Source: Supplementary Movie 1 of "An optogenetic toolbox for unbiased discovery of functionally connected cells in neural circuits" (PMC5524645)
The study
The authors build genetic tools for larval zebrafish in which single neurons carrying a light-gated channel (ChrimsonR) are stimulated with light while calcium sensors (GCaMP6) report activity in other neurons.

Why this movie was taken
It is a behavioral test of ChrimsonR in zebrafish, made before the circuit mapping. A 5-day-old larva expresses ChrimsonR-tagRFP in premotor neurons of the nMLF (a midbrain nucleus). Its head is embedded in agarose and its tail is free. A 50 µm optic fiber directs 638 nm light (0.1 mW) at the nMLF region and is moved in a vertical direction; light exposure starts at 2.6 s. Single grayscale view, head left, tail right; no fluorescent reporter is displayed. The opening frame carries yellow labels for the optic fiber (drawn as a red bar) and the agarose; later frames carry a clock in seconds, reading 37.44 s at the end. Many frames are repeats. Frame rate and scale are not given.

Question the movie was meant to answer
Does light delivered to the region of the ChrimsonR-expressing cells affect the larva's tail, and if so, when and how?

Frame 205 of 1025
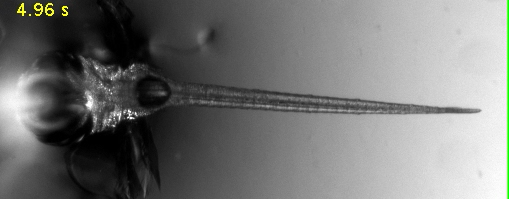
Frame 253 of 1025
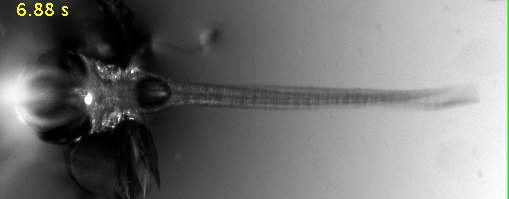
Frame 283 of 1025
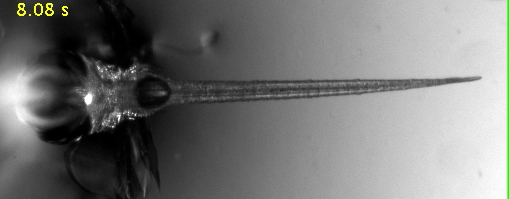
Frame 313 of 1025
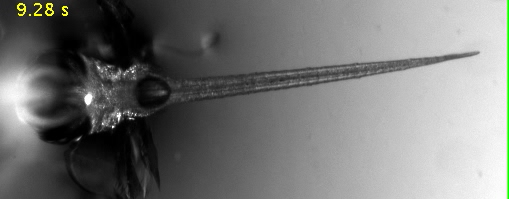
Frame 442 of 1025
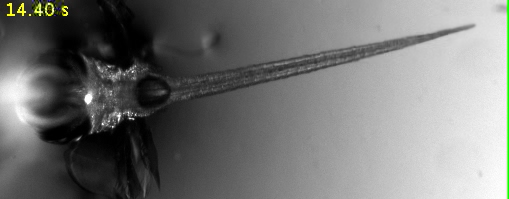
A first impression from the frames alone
Bend direction reverses twice with small fiber shifts, although the scatter spot never visibly crosses the midline. Seen: the tail bends toward the scatter side. After the scatter tightens and shifts toward the midline (about 5.5-6.4 s), the tail later goes about 10 degrees past rest to the other side. When the scatter spreads back (about 15.8-16.3 s), the tail reverses within a few tenths of a second and crosses rest. Established: nMLF neurons largely act on their own side. Inference: a sub-nucleus shift of a 50 µm fiber could swap which nMLF dominates, so direction could read out the left-right difference in drive rather than absolute drive. A less obvious alternative is that the more compact, perhaps more intense spot pushed same-side neurons into depolarization block or channel desensitization, leaving opposite tone unopposed.

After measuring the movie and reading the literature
Moving the light sideways steers the tail
In one larval zebrafish, moving a thin light fiber sideways over the head made the tail swing to the other side, and moving it back made the tail swing back; the paper's own Supplementary Figure 2C already plots this.

What cannot be tested comes first: there is one fish, one reversal each way, no opsin-negative or fixed-fiber control, and no recording from the nMLF here. Cause is therefore inferred.

What is seen is clear. In 2 of 2 large sideways fiber moves the tail reverses: -9 deg, then +10.4, then -11.5 around light-off, with slow return afterwards. The two reversals differ. The first starts half a second after the fiber passes mid-travel with a short swim-like beat, nearly stalls at -1.4 deg, and crosses rest only after a further small fiber step near 8.1 s. The second is smooth, without a beat, and crosses rest about a second after mid-travel, not within a few tenths.

The reader's 'small, sub-nucleus shift' does not hold. The saturated spot moves about 4.5 px, but fiber-linked optical features move 5-8 px, about 42-65 um, against about 65 um between the two nMLF in the paper's panel. The reader's remark that the spot does not cross the midline stands on the axes I could fit, but the axis is uncertain by several pixels and the spot does not report light at nMLF depth.

The best explanation is a change in which nMLF gets more light, each bending the tail to its own side. A slowly relaxing follower of fiber position fits well: linear 0.958-0.976, saturating 0.989-0.990, binary 0.988, constant light 0.25. Binary and graded versions cannot be told apart. Faster drift after 3 of 3 same-direction steps speaks against a purely binary switch, though two changes are small. This leaves the reader's left-right difference idea possible, not shown. Block of the first side is unlikely: the spot is still large after 16.4 s when the tail bends the original way, but saturated pixels cannot measure dose. A visual or skin response to red light remains open.

It is not new. Supplementary Figure 2C plots tail angle and lateral fiber position for this same fish, with the same sign changes; my fiber trace correlates 0.98 with it, though its later steps are larger. The text calls the test an established protocol. The closest other paper opened, PMC10006170, shows one-sided nMLF ablation impairing the same-side bend. Thiele 2014 could not be opened. The other two movies are anatomical renderings.

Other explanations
1. Depolarization block or desensitization of the first side, opposite tone unopposed: about 0.06, untested. For: saturated spot area rises 24 -> 49 px at the first move. Against: area is also 43-46 px after 16.4 s when the tail bends the original way; total head scatter falls slightly (29.7 -> 26.3); direction follows fiber position both ways. Saturated pixels cannot measure dose, so a minor role is not excluded.
2. Visual, skin or heat response to the moving red light: about 0.1, untested. For: no opsin-negative or blinded control; a swim-like beat begins about 0.5 s after the first move; the pectoral fin moves. Against: sustained posture matched to side, beginning at light-on and decaying at light-off.
3. Spontaneous swim beat resetting posture: contributes to reversal 1, which weakens it as a clean steering event; absent from reversal 2. About 0.03 as the sole cause.
4. Mechanical push or drift: about 0.01. Bladder profile best-match shift within 0.75 px; after light-off the tail relaxes while the fiber stays still.

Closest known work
Nearest opened: PMC5524645 itself: Supp. Fig. 2C plots the same fish and relation; nothing about the two reversals is left as new.
PMC10006170, Sugioka 2023 (opened in part): one-sided nMLF ablation impairs the same-side bend; cites Thiele 2014 for bends on optogenetic nMLF activation and left/right-biased swimming. Differs: roll tilt and ablation, no moved fiber.
PMC12119039 (opened in part): s1171t line instrumental in linking nMLF cells to steering (Thiele 2014) and tail bending (Dal Maschio 2017); no fiber moves.
PMC4281881 (opened in part): cites nMLF in swim orientation; no stimulation test.
PMC4157661, Thiele 2014: tried, not in the open collection, not read; that one-sided stimulation there gave same-side bends is recall, a lead only.

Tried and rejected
My earlier claim that side selection is near-binary and small steps matter little: rejected, the step near 8.1 s changed tail speed sixfold and a saturating graded curve fits equally well. My earlier claim that the neutral fiber point sits near the head axis: withdrawn, the axis is uncertain (90.5-97 at x = 90) and its highest values use fiber-lit pixels. Scatter spot as fiber gauge: saturated. Plain lag correlation: r 0.91 at 1.04 s mixes delay with relaxation; a free-lag fit gave an unphysical -0.38 s. Brightness-edge midline: inconsistent. Splices or drift: none found.

